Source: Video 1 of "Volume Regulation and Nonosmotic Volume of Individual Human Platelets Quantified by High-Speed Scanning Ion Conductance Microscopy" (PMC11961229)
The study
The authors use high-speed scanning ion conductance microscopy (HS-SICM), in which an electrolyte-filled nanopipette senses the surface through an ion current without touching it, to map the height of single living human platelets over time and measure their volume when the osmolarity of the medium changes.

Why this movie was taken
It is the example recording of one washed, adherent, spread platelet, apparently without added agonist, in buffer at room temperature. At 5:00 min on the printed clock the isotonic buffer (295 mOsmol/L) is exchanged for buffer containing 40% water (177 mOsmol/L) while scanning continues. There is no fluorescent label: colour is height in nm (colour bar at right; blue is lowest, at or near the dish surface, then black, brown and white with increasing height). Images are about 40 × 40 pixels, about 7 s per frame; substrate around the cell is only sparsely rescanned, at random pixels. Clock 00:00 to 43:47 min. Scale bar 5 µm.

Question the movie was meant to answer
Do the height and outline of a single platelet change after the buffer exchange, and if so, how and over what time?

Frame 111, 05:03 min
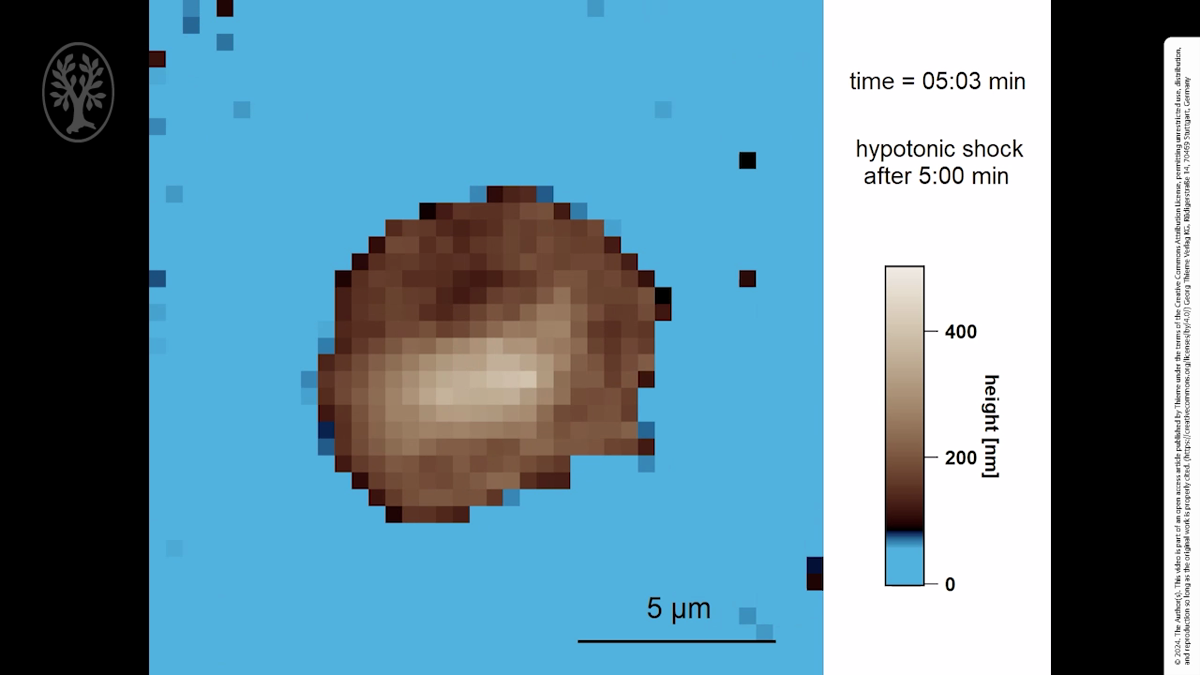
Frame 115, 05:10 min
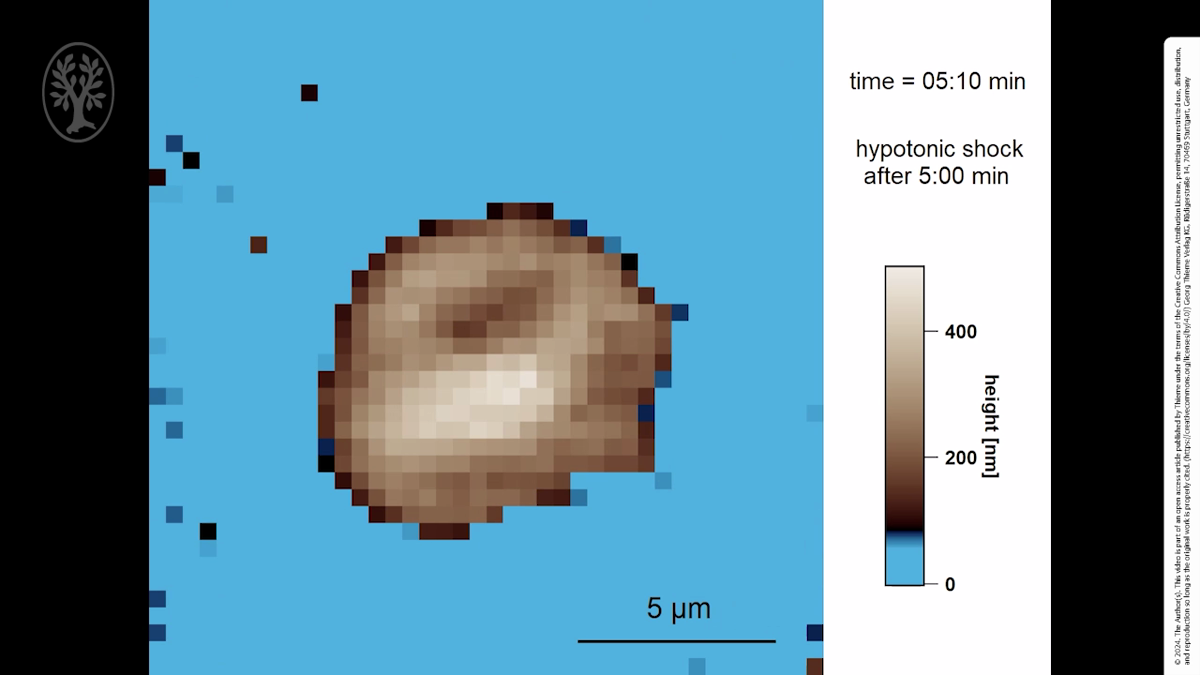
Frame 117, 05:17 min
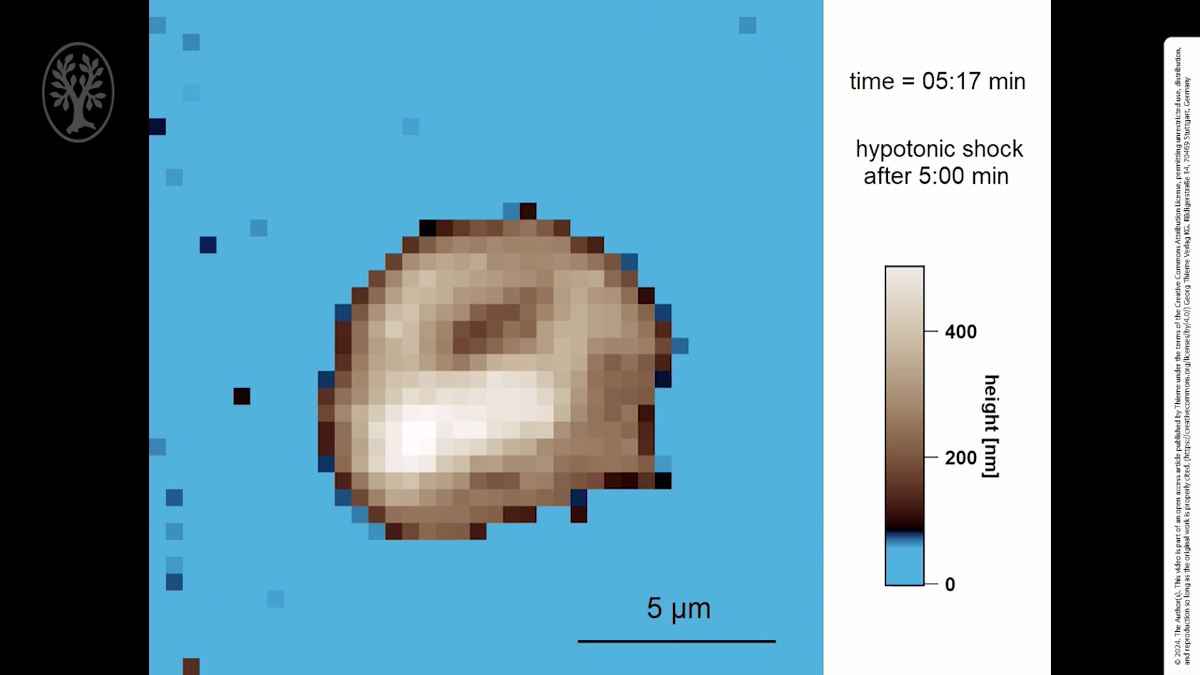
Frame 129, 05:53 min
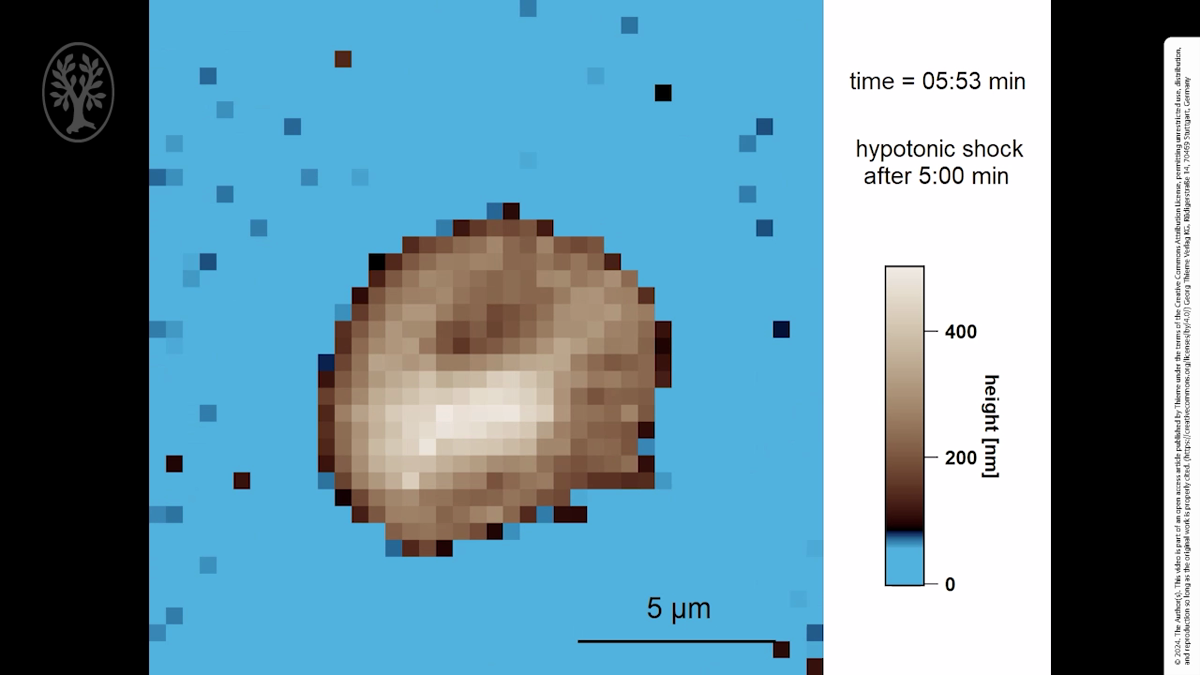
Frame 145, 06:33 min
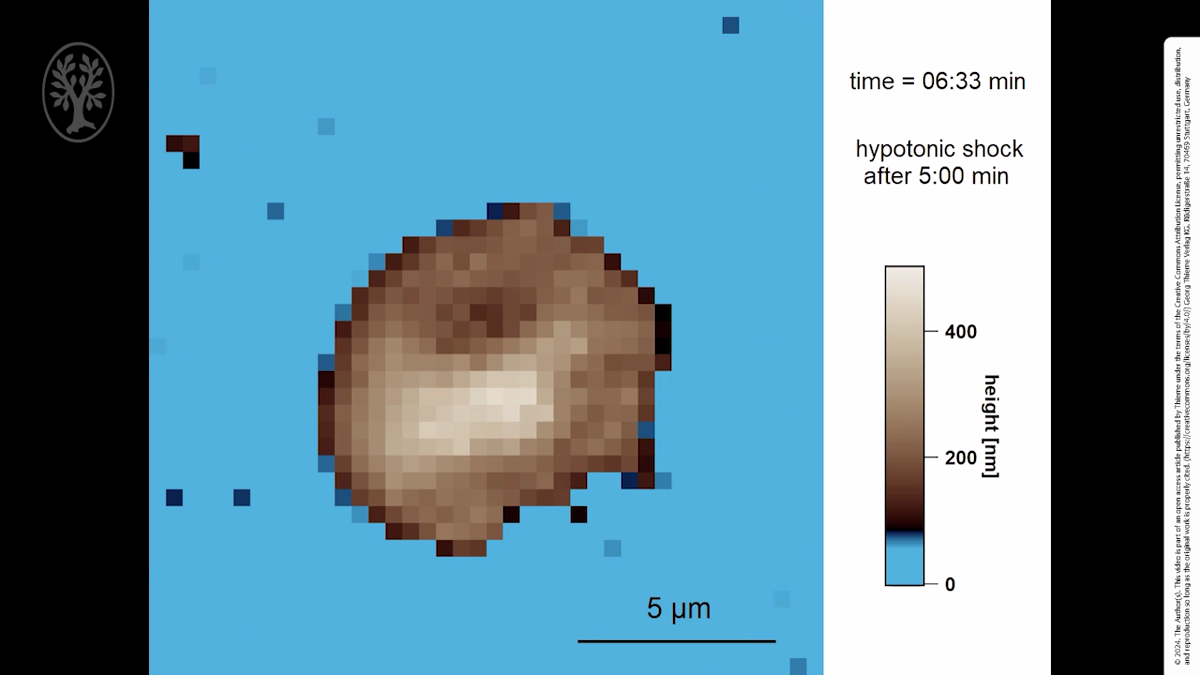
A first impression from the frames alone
Swelling is strongly uneven: one ridge end balloons and drains within a minute while an oblique trough stays low inside a raised ring. Seen: at 05:17 the ridge end farthest from the notch reaches or exceeds the 500 nm scale limit, and the lamella rises in an arc around a narrow, sharply bounded trough that hardly rises. By 05:53 that end has dropped and the summit is back at the other end of the ridge. The trough that resists swelling lies closer to the mound than the broad pre-shock low, and is not the later thinnest band near the margin. Inference: upper and lower membranes may be tied together at the trough by cortex or adhesions, while the far ridge end is a soft or weakly attached cortical patch. Swollen canalicular spaces could also produce a fast, reversible local bulge. The background predicts a height change but not this map of compliance.

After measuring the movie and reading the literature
Flooded platelet bulges off-centre, leaving a low patch
In one spread platelet given one sudden dilution, one side rose about 200 nm while a small inner patch rose only about 60 nm, and both settled over minutes as the whole cell lost volume; part of the apparent pattern came from the image sliding sideways during the fluid exchange, and the cause of the unevenness is untested.

What cannot be shown comes first. This is one cell and one shock, with no stiffness, actin or adhesion image and no second shock, so neither the cause of the pattern nor its permanence can be tested here.

A spread platelet put into 40% water gains about half its volume within 20 s without widening, then loses the excess over minutes. The first reader noticed that the rise is uneven. That is correct, but a plain before/after map misleads: it shows a trough that sinks and a negative upper rim. The image slides down by up to 1.8 rows (0.77 µm) during the exchange and slowly returns.

After edge registration the trough rises by 60 nm, the far ridge end by at least 213 nm (display clipped), the upper-left lamella by 165 nm, the right lamella by 126 nm and the notch end of the ridge by 115 nm. The trough is lowest of these five regions in 13 of 13 scans and the far end highest in 12 of 13. Simulated drift plus re-registration creates at most 3.5 nm of false gain, and simulated uniform or proportional swelling does not give the observed order. Gain is unrelated to pre-shock height (r=0.08).

Two parts of the report weaken. The far end does not drain alone within a minute: it is half-drained at 71 s and the whole cell at 77 s. The trough is not cleanly apart from the earlier low; neighbouring pixels do gain 160 against 60 nm, but the minimum moves three columns at most and stood near the trough just before swelling.

Both 80%-water movies also inflate away from the old summit (2 of 2), but none keeps an enclosed trough (0 of 2), and their 25 s scans straddle the exchange.

The best explanation is ordinary osmotic inflation of a pinned, internally uneven cell followed by regulatory volume decrease. Tethering, stiff cortex and osmotically inactive contents all fit the low patch. Published maps with soft bodies and stiff lamellipodia (PMC12355061) would not by themselves predict a doubling lamella.

The source paper pictures the off-centre peak in Fig. 2A for this very cell and the trough in Fig. S2A, but discusses only height and total volume. What remains new is a drift-corrected local gain map of one cell: a modest lead. Repeating the shock on the same cell, with lateral drift corrected, would decide whether the pattern belongs to the cell.

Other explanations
1. Whole pattern from drift (3%): drift is real and explains the false fall of the trough, but the simulation leaves at most 3.5 nm per region. Far-end gain stays 200–217 nm over row shifts 0 to −2.1 and 175–222 nm over column shifts ±1; trough 40–70 nm.
2. Scan order or line flattening (5%): frame 115 is affected, but the ranking holds through the later scans; gain correlates with column (−0.64) and hardly with row (−0.14). The column trend is not fully excluded as instrumental because I did not find the fast axis stated; substrate on both sides stays at the floor, against tilt.
3. Pipette or conductivity effect (3%): current settles in about 20 s (Fig. S1F), the pattern lasts longer.
4. Canalicular swelling (5%): those spaces are open to the medium (established knowledge), so dilution should not itself inflate them; no marker.
5. Upper and lower membranes tied at the trough (14%): fits a low patch, but the patch rises 60 nm and dense contents fit equally.

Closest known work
Nearest: PMC11961229 (source, opened): same cell and frames, asymmetric peak plotted in Fig. 2A. What is left as new is only the drift-corrected local gain map and the statement that gain does not follow pre-shock height in this cell. PMC12355061 (opened, passages): SICM stiffness maps of spread platelets, softer body and stiffer lamellipodium; no osmotic shock. PMC5500533 (opened, passages): maps of local height change in spread platelets, low when unstimulated, waves and protrusions with thrombin; no osmotic shock. PMC6012506 and PMC5459805 (not opened, abstracts): agonist-driven platelet ballooning. PMC10579240 (not opened, abstract): traction force under osmotic shock. Nine searches found no local map of platelet swelling; the open-access subset is incomplete.

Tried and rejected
Rejected: trough falling (drift); separate fast drainage of the far end; uniform and proportional swelling; gain depending on distance from the edge (r=0.08). Weakened: trough at a different place from the pre-shock low; a generally repeating trough (0 of 2). My automated trough search in uncorrected frames failed by locking onto the cell edge. In the 80% movies gain against pre-shock height also had no consistent sign (−0.31 to +0.23). A check failed on a syntax error and was rerun as a check.

